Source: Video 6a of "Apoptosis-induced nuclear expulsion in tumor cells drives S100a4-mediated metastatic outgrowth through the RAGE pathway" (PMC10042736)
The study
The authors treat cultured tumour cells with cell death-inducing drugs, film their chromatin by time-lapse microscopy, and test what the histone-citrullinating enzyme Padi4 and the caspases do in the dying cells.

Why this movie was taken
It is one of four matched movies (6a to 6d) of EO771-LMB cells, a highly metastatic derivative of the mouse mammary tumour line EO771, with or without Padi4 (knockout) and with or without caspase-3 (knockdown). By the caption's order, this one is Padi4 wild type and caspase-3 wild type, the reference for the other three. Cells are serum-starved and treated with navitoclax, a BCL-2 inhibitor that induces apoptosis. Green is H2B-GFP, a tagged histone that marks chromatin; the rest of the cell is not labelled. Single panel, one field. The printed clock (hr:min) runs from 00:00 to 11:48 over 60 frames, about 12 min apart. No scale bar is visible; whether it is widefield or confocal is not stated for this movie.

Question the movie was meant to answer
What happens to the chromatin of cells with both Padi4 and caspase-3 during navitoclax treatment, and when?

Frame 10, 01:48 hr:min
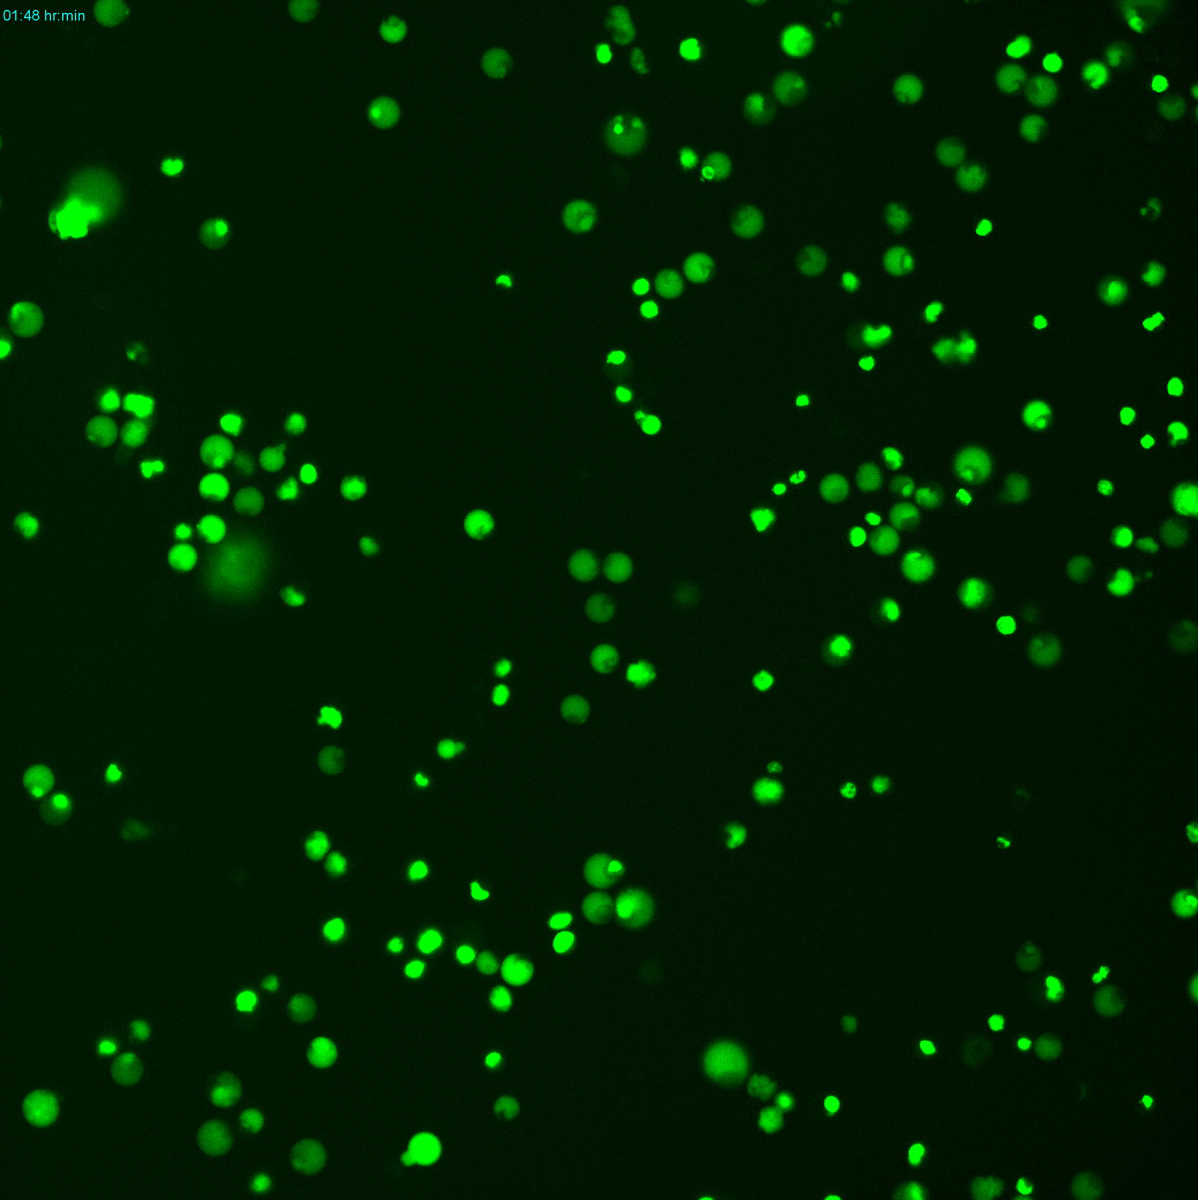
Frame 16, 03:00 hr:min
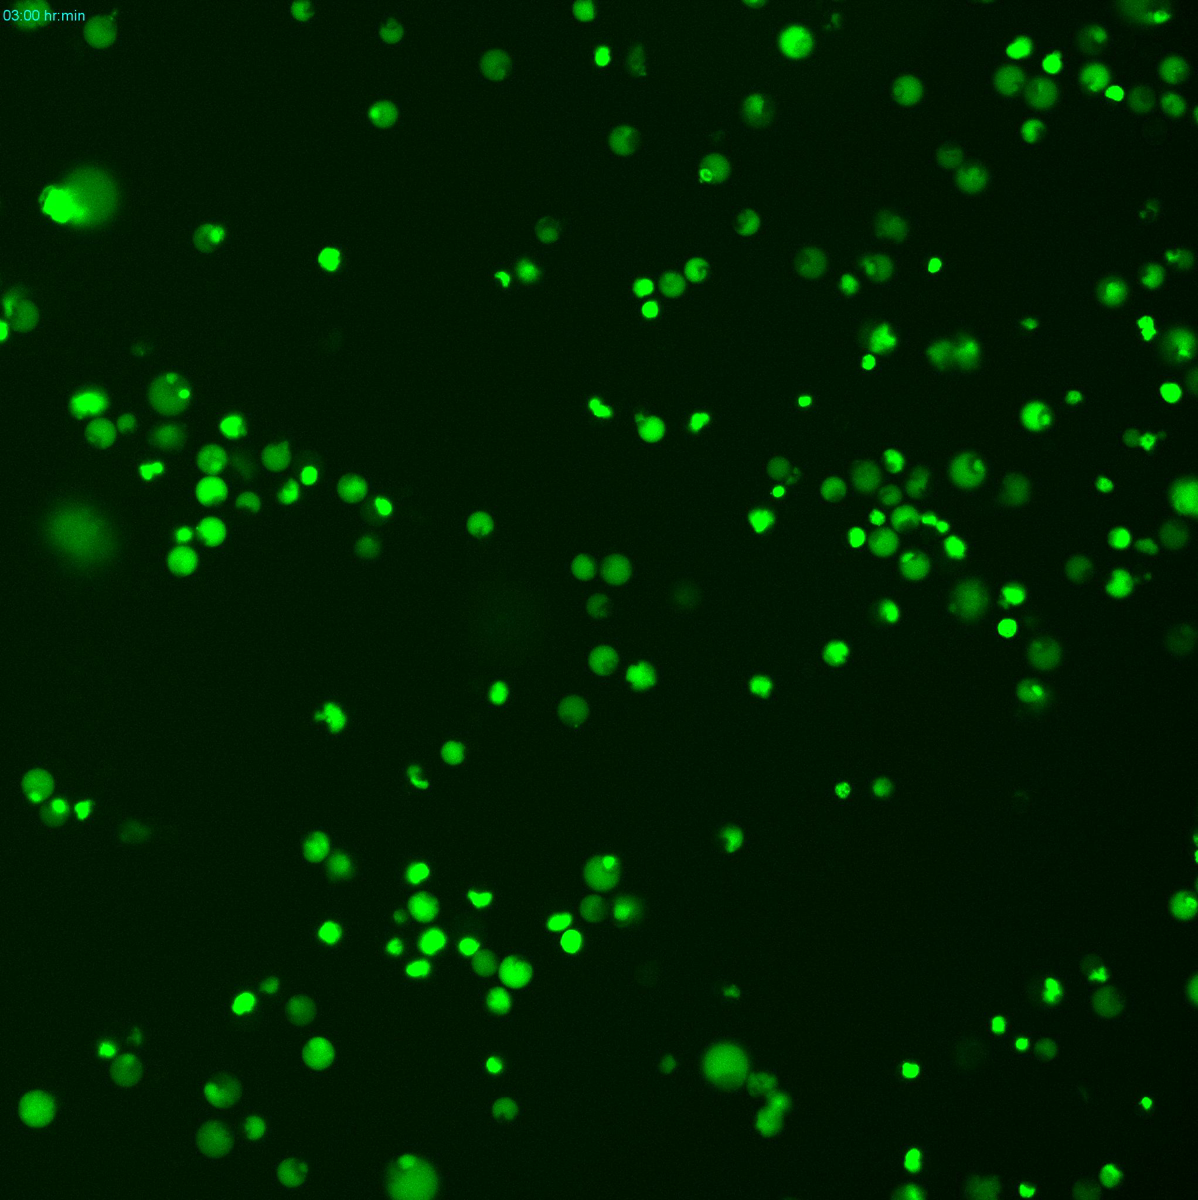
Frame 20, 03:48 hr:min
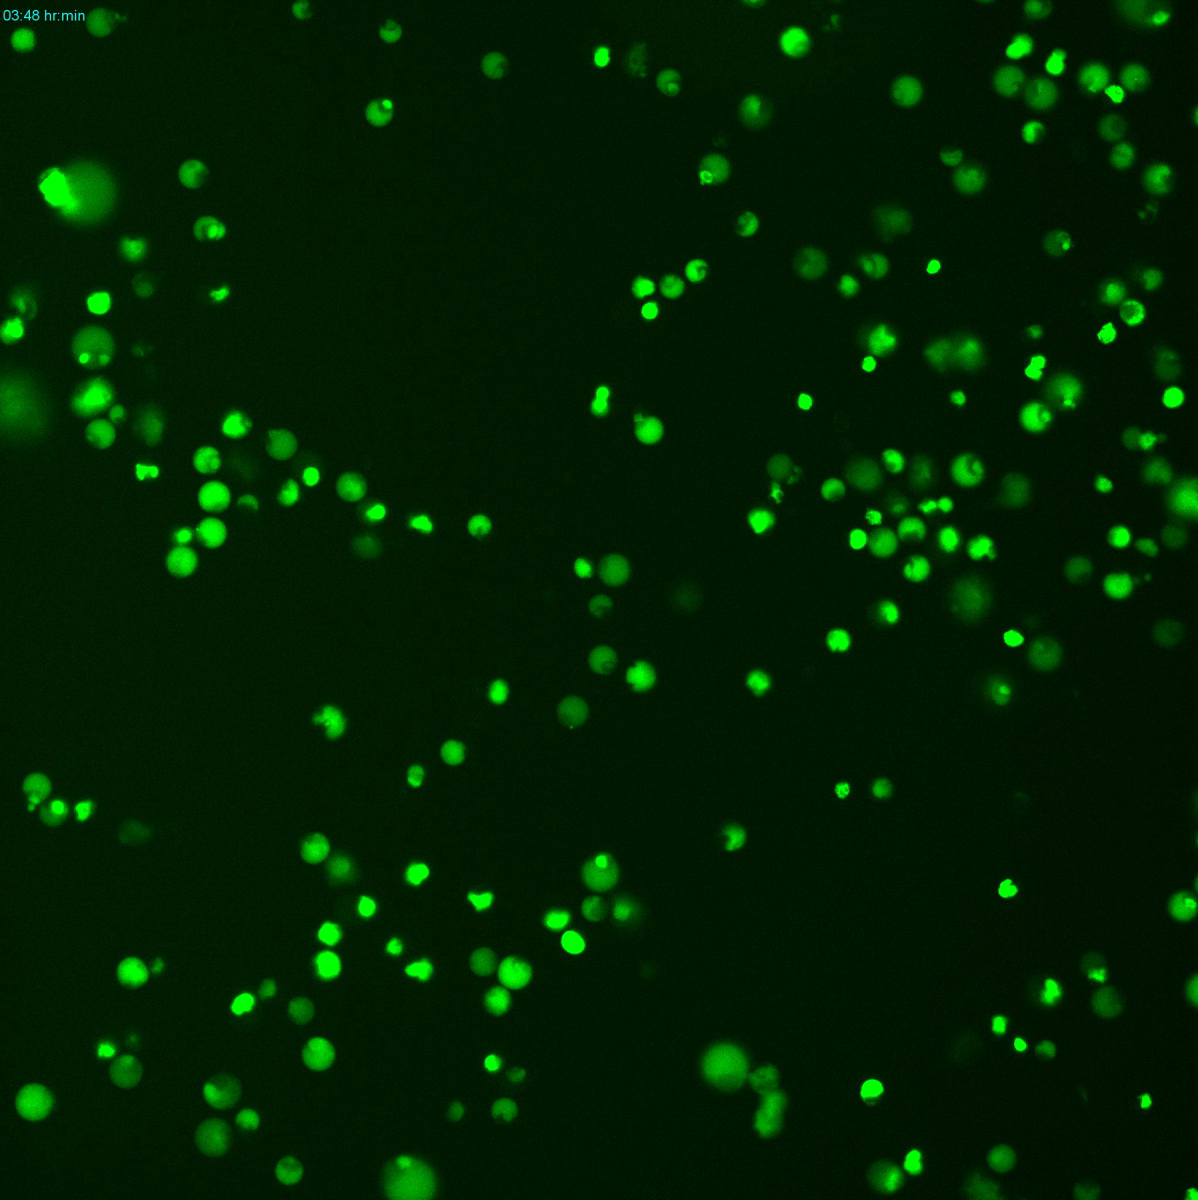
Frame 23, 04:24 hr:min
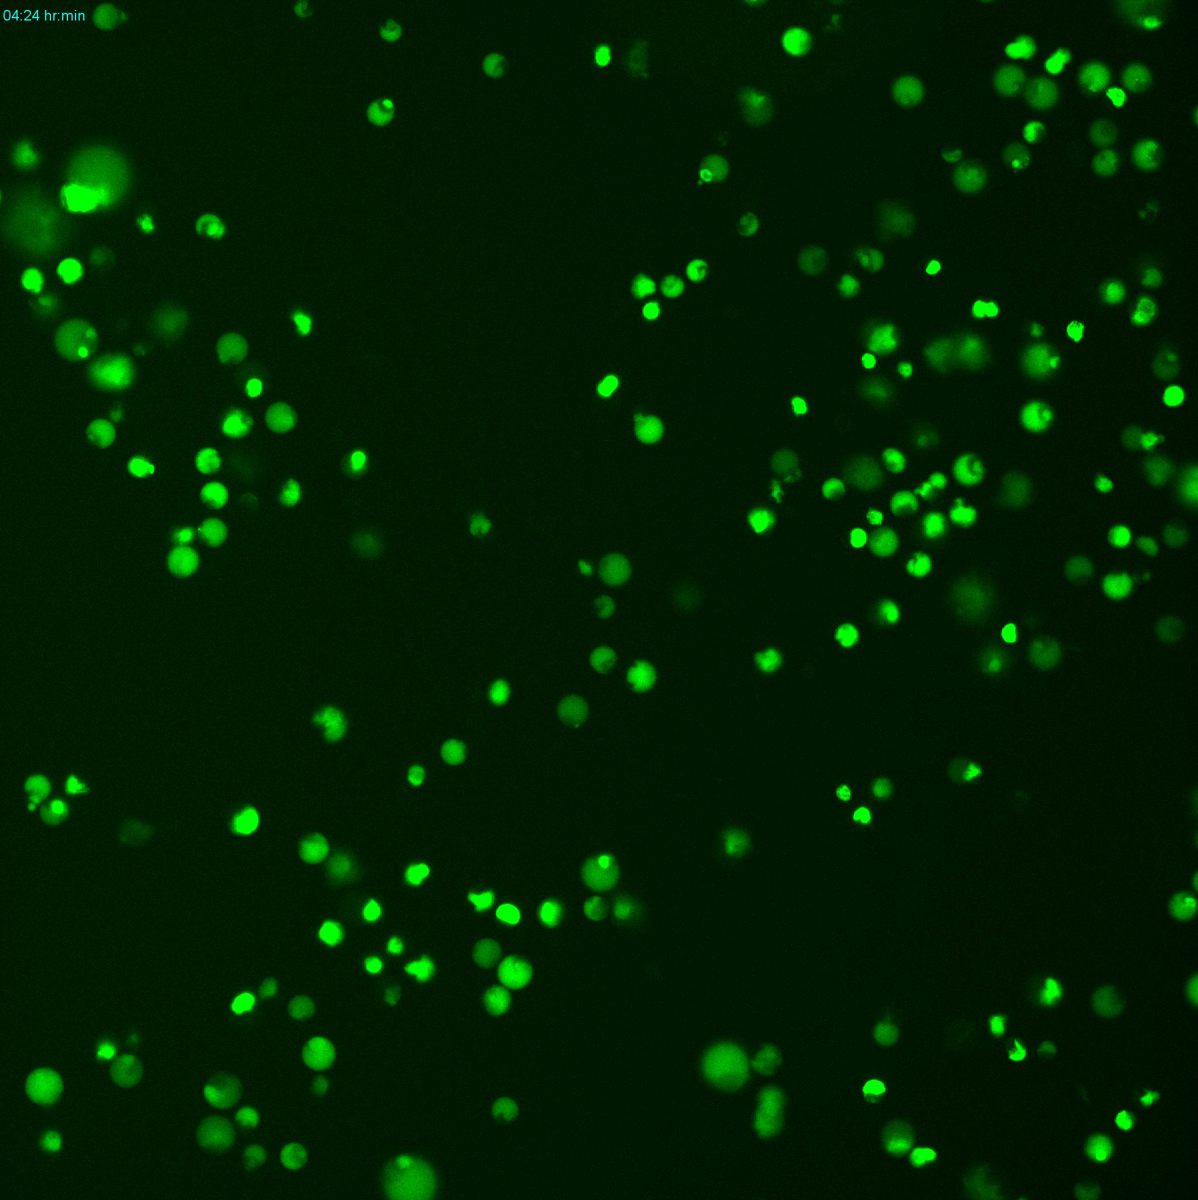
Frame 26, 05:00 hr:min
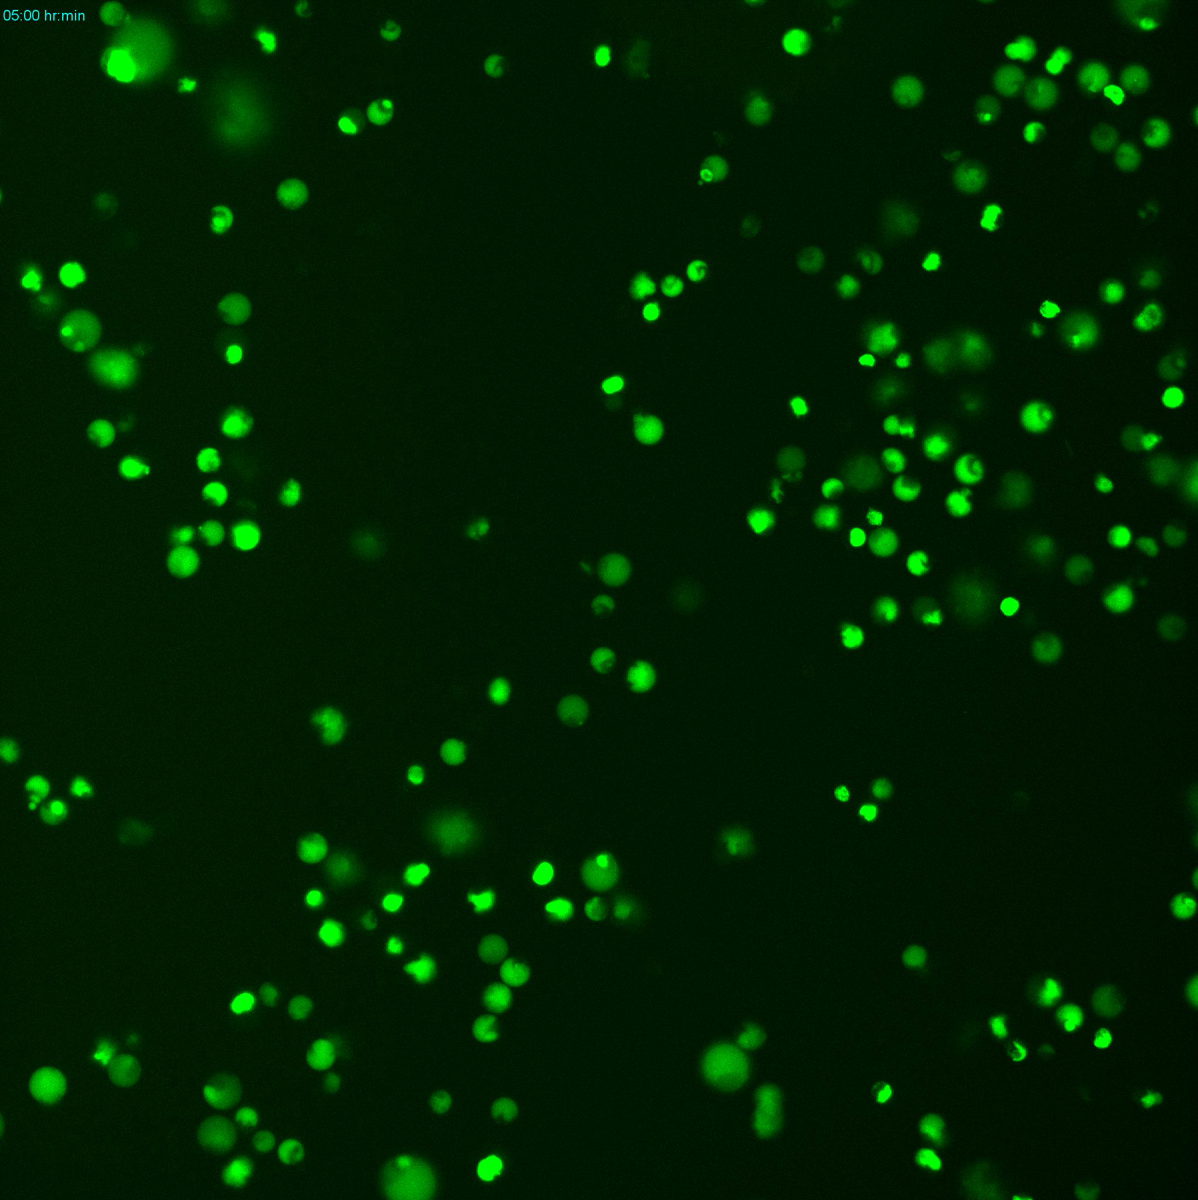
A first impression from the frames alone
Stepwise histone loss separated by a contraction phase. Seen and measured in the notes: signal drops by about 25-40% within one interval, then stays nearly constant for about an hour while the body narrows and brightens. Two of these three cells show a second loss by 04:24. Simple leakage would give a continuous decay. Established: a ruptured cell loses soluble contents quickly. Inference: the first drop could be release of mobile histone at membrane rupture, the plateau collapse of a chromatin gel or membrane around bound histone, and the second drop nuclease or protease release of the bound pool.

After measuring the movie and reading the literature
Dying nuclei lose histone in two steps
In one movie, 16 of 158 tracked drug-killed tumour cells lost about a third of their glowing histone abruptly, shrank for one to several hours while keeping most of the rest, and then lost much of that remainder too.

Some cells killed with navitoclax in this movie do not simply fade. I measured total histone-GFP in the three named cells. The large sphere lost 28% in one 12-minute interval, the crescent beside it 27%, and the left member of the centre pair 21% over two intervals. Each then kept most of the rest for about 70 to 150 minutes while its half-area fell by 40-60%, and each then lost 60-80% of the remainder. The right member of the pair kept its signal, so field-wide illumination or focus is not the cause.

The field contains more such cells, though they are a minority: 16 of 158 isolated tracks met every condition, and 15 of 44 heavily fading cells did. The first loss was typically 30% and the plateau about 108 minutes. Before the first loss the bodies swelled at constant signal; afterwards they shrank at nearly constant signal. That reversal is the most informative feature and fits failure of an osmotic barrier that lets a mobile pool out and leaves a chromatin mass that then collapses. Edges did not blur at the step, and 10 of the 16 cells were essentially unsaturated.

The cause is untested. There is no membrane dye, DNA dye, z-stack or nuclease inhibition. A faint halo accompanied the second loss, but none was clear at the first, where release should also show. GFP quenching therefore stays possible.

The strict pattern was rare in the matched movies lacking caspase-3, Padi4 or both (0/147, 0/159, 1/343), and dimming the main movie did not abolish detection. I do not claim a genetic requirement. A sharp first loss plus plateau also occurs there (10, 18 and 14 cells), looser rules give 8, 13 and 11 against 22, one field stands for each genotype, and 6b cells step late, so the film may end too soon. The 4T1 double-wild-type movie gave 0 of 112; 8a gave 0 of 179 with an unvalidated overlay.

The paper measures chromatin area. I saw no stepwise histone loss in the passages read, in Figs 1 and 2, or in Extended Data Figs 2 and 3, the figures cited for this experiment; the supplementary passages hold only flow gating. The nearest paper I opened, PMC4649531, describes caspase-dependent death with abrupt swelling and DNA release, then slow contraction. What remains new is the near-flat contracting plateau between two histone losses, not found in six searches. It is best read as a finer view of a known lytic end to apoptosis.

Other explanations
1. Focus change, rolling or detachment (about 5%). For: debris moves, the optics for this movie are not stated, and the large sphere shifts about 4 px at its drop. Against: unchanged neighbour, no edge blur at the step, stable total through large size changes. No z-stack to settle it.
2. Saturation or display stretch (about 5%). For: bright cells clip at 255 and linearity of the display is unknown. Against: 10 of 16 have fewer than 5 saturated pixels and the first drop dims unsaturated cells.
3. Smooth leakage or bleaching (about 5% for the strict cells). For: many other cells do fade without the two steps. Against: plateau -2.5%/h between losses; but plateaus were selected to be flat.
4. GFP quenching without histone leaving (about 15%). For: one fluorophore cannot exclude it, and the first loss has no clear halo. Against: size change flips at the same moment; rupture into neutral medium would brighten GFP if anything (established knowledge).
5. Envelope rupture first, plasma-membrane rupture second (about 20%). For: order known in NETosis. Against: signal still held inside the cell should stay in the aperture; not testable without a membrane marker.
6. Pinching off of a fragment (about 5%). Against: none seen in galleries.

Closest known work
PMC4649531 (opened), nearest: HeLa cells in caspase-dependent death shrink, then abruptly swell and release genomic DNA, then release DNA slowly for about 5 h with slow contraction of the swollen membrane. Same: caspase-dependent death, abrupt release, then slow contraction. Left as new: histone-GFP rather than DNA dyes; a partial loss, a near-flat contracting plateau and a second loss in single cells (16/158), rather than slow continuous release.
PMC6138659 (opened): NETosis in three phases, area-based; swelling until rupture is the same, but chromatin is released outward; no contracting plateau in passages read.
PMC12317086 (opened): same topic, proteomics of expelled chromatin; no loss kinetics in passages read.
Not opened (title/abstract only): PMC3846476 (DNase gamma cuts chromatin in necrosis), PMC6288192, PMC12401683 and PMC6817590.

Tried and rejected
- Defocus: no edge broadening at the step.
- Saturation: 10 of 16 have fewer than 5 clipped pixels.
- Low brightness as the reason other movies lack it: main movie dimmed to 0.6x and 0.4x still gives 18/179 and 23/172. This tests brightness only, not stage of death or density.
- Noise: time-reversed search gives 7 false gain steps vs 48 tracks with losses in 6a, but 17 vs 57 in 6b, 10 vs 62 in 6c, 8 vs 46 in 6d, so single steps in 6b especially include false ones. Any-step tracks are as common in 6b and 6c as in 6a.
- Galleries of 'sharp' events in 6b-6d are a mix of swelling, blurring, overlap with passing cells and very dim bodies, so the automated first-step counts there are not all the same event.
- Brightfield in 8a as a membrane test: the six events were noisy, not comparable.
- 7a frame 1 matches the last frames, not frame 2 (correlation 0.54); excluded.
- Plateau-contraction p values (MWU 0.0014 to 2e-5) are per cell, one field each, after selection; not used as proof.
- Not run: time-reversed null for the strict two-step rule; matching genotypes by stage of death.

